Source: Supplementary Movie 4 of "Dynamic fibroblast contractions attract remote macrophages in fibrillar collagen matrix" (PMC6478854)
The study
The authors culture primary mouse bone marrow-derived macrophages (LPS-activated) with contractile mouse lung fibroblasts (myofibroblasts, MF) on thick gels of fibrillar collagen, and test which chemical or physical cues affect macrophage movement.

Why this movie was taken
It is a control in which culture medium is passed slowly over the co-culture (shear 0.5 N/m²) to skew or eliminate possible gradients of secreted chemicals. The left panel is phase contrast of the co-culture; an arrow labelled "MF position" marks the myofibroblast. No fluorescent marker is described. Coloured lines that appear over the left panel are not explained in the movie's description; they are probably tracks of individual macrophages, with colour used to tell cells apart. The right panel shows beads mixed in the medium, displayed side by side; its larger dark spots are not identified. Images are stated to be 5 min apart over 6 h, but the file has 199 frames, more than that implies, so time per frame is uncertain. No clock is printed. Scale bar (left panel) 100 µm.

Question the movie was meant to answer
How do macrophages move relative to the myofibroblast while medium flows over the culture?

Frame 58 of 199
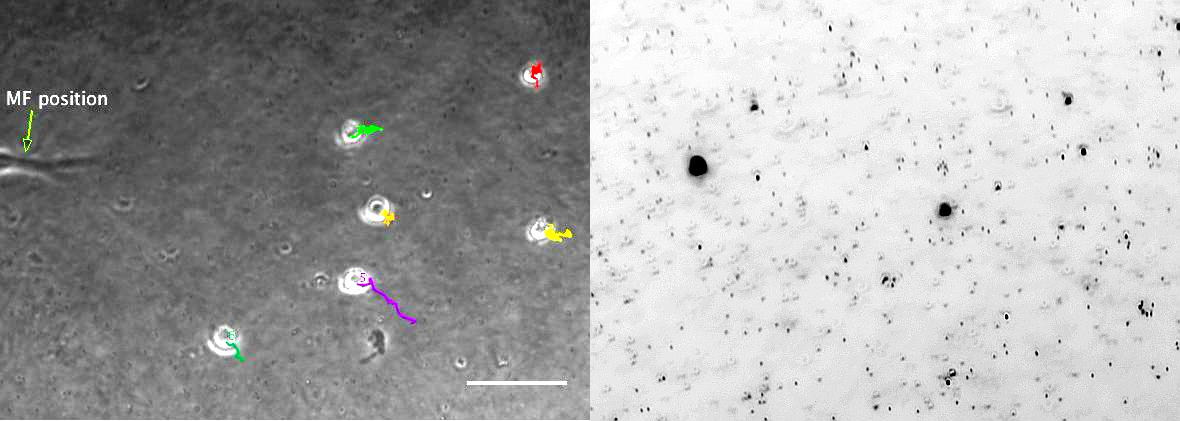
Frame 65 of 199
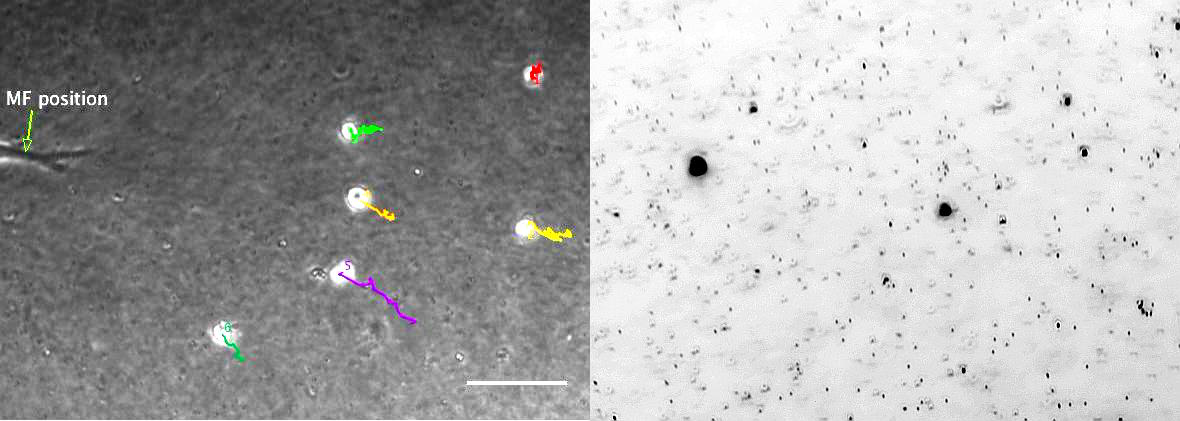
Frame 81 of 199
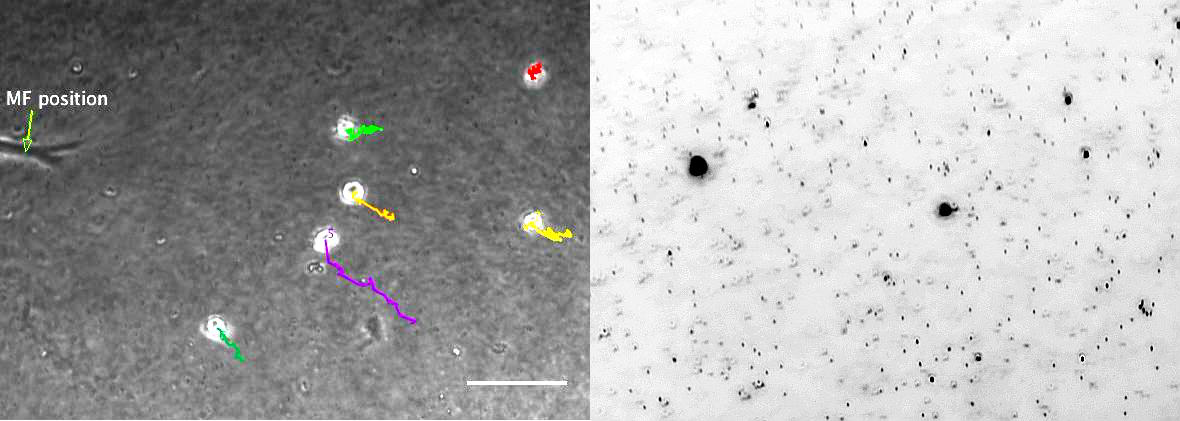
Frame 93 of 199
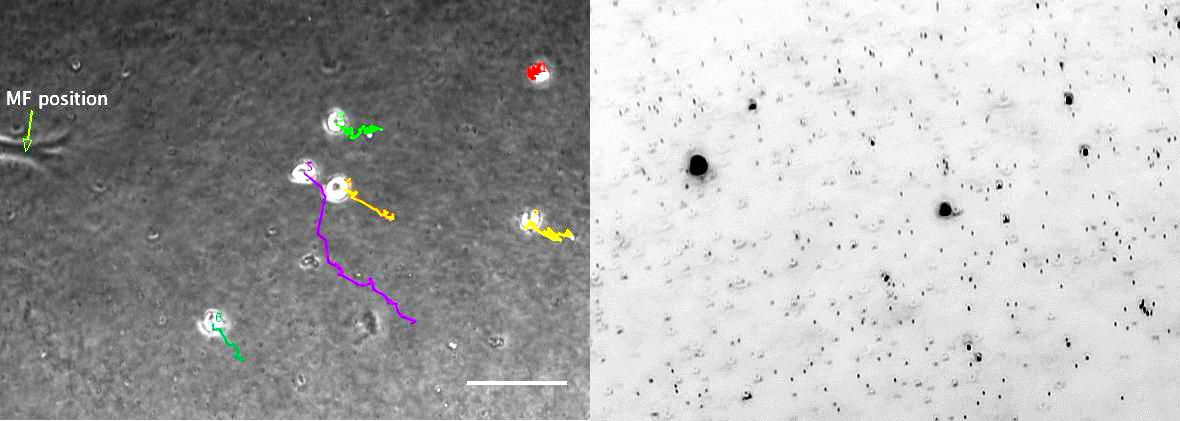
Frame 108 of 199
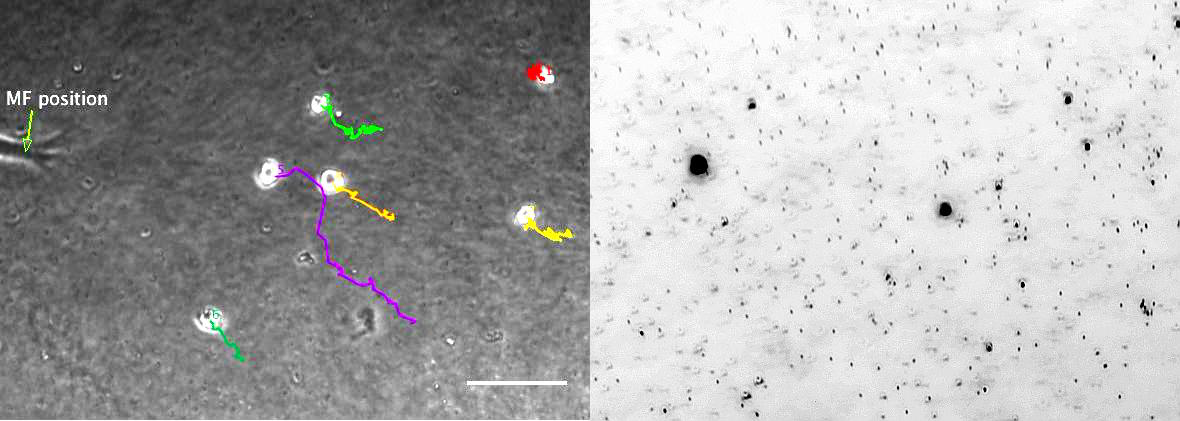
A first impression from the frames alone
A small non-macrophage particle crosses the field on nearly the same heading as the macrophages, then stops beside cell 3. Seen: a tiny refractile particle beyond cell 4 moves in bursts obliquely toward the myofibroblast's side. It covers roughly 120 µm over the sampled frames, most of it between 85 and 97. It stops next to cell 3 and stays there until cell 3 leaves around 165-170. Its heading is within a few degrees of cell 5's whole-movie heading and runs across the beads' heading. Nearby debris shifts only a few µm in the fast phase. Inference: it could be a small motile cell or fragment, debris pulled on a fibre or by a cell, or loosely held material carried by local flow. The last case would mean that flow at the gel surface does not follow the bead panel's heading, or that the panels differ in orientation, and it would weaken my argument that drag cannot explain the approach. Identity across the sparse sheet frames is likely but not certain.

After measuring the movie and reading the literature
Loose specks hop across the stated flow
In one control movie where medium flows over macrophages on collagen, three of eight loose specks followed hop across the drawn flow direction, in roughly the macrophages' heading, so simple downstream drag does not explain how they move; what does is unknown.

The observation holds; its cause is untested, because flow at the gel plane was never imaged here and no other flow movie exists.

A refractile body about 5 µm wide is one object in consecutive frames from 13 to 97. It appears earlier than the reader thought and travels about 190 µm relative to the gel at about 123°, up and left. It makes five hops, at frames 13-17, 25-29, 57-61, 85-89 and 92-97, with rests and slow creep between. About 99 of the 137 µm covered after frame 57 falls in frames 85-97. Neighbouring gel moves at most 2 px, so matrix contraction and stage drift are excluded.

The ending needs correcting. The body does not just stop beside macrophage 3. It closes from 81 to 13 px while that cell is moving, stays some 70 frames, and is left behind when the cell departs.

Two smaller specks also travel: 152 µm at 90° in frames 4-16, and 59 µm at 134° in frames 34-39. Five other loose bodies stayed put. So three of eight hop. A strict mover search gives five chains against about 0.5 from shuffled frames. Beads in the right panel run up-right, as does the flow arrow on this field in Fig. 2e. The three specks cross that direction. The main one is within 3° of macrophage 5's heading, but the six cells span 29-153°, so the match is with one cell, not all.

I favour intermittent passive transport of loosely held bodies, at about 45%. The specks differ in size and timing, and the early hops point at neither cell 3 nor the myofibroblast. Against it: most loose bodies did not move, the heading is not downstream, and a free body at the stated shear should be swept away far faster (my estimate). Pulling by cell 3 fits frames 85-89 within 6°, but no process is visible and the body slips back. A small motile cell fits the rest-and-hop pattern.

The paper tracks only macrophages. The nearest other work opened, PMC6550536, shows osteoclast precursors moving nearly across flow in a shear gradient, but those are actively sensing cells. No-flow movies are not clean negatives: Movie 5's phase panel gave 24 chains, only five of them viewed.

The consequence is modest. Crossing the flow is no longer by itself proof of macrophage attraction in this field, if the specks are passive. It does not overturn the paper, whose no-flow movie shows cells converging from many sides. Beads at the gel plane, reversed flow and a run without myofibroblasts would decide.

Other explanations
1) Cell 3 reels P1 in by an unresolved process or fibre (about 25% for the last leg, under 10% for the whole path). FOR: f85-89 heading 137° against 143° to cell 3, gap 81 to 34 px. AGAINST: no filament seen, about 80 µm reach, slips back at f89-91, f92-97 is 25° off, P1 left behind at f170. A speck ahead of P1 at f85 is in one frame only. Tests needed: membrane or fibre imaging.
2) Small motile cell or fragment (about 20-25%). FOR: rest-and-hop, speed like macrophage fast phases (27-44 px in 4 frames), heading within 3° of cell 5, joins cell 3. AGAINST: about 5 µm and round; P2 and P3 smaller. Test needed: a nuclear or live-cell stain.
3) Flow at the gel differs from the drawn arrow (secondary flow or orientation error), about 10-15%, overlapping the best guess. Against: 5 static bodies; hops not synchronous.
4) Gel strain or stage drift, under 3%. For the f57-61 hop the last frame pair crosses a break.
5) Several particles taken for one, under 5% for f13-97.

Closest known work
PMC6478854 (source; passages and Fig. 2 opened): same movie, macrophage tracks only. New: the loose bodies and their heading.
PMC6550536 (passages opened): nearest other work. RAW264.7 osteoclast precursors move nearly 90° to flow in a shear gradient, and the authors note that a cone-plate chamber may carry secondary flow. Same: cell motion across the flow. Differs: living cells actively sensing a gradient by calcium signalling, rather than small loose bodies hopping; their beads followed the mainstream.
PMC5788888, PMC6222982 (abstracts only): nanotubes in myeloid and other cells, to 150 µm; relevant to rival 1, not seen here.
PMC6750930 (abstract only): macrophages shed about 30 nm membrane particles; much smaller, left behind.
Not found in 7 title-and-abstract searches: off-flow hopping of loose bodies beside macrophages. This is a small search.

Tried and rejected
- Nearest-peak tracker lost P1 after f93 and gave false stops; replaced by seeded peaks.
- A 'leading twin' ahead of P1 was a linking error.
- Loose linker produced many spurious movers; replaced by a strict search with a shuffle null.
- Common flow surge: P3 hops while P1 rests; cells show no common step in P1's hops.
- Cell-5 auto-track swapped to cell 4; re-seeded.
- Post-f98 follow jumped to cell 3; re-seeded.
- Long-gap gel drift unreliable; superseded by a check.
- A sixth 'static' body (peak 4-9) was not really followed and is not counted.
- Mover search in Movies 3 and 5 did not give a clean negative.

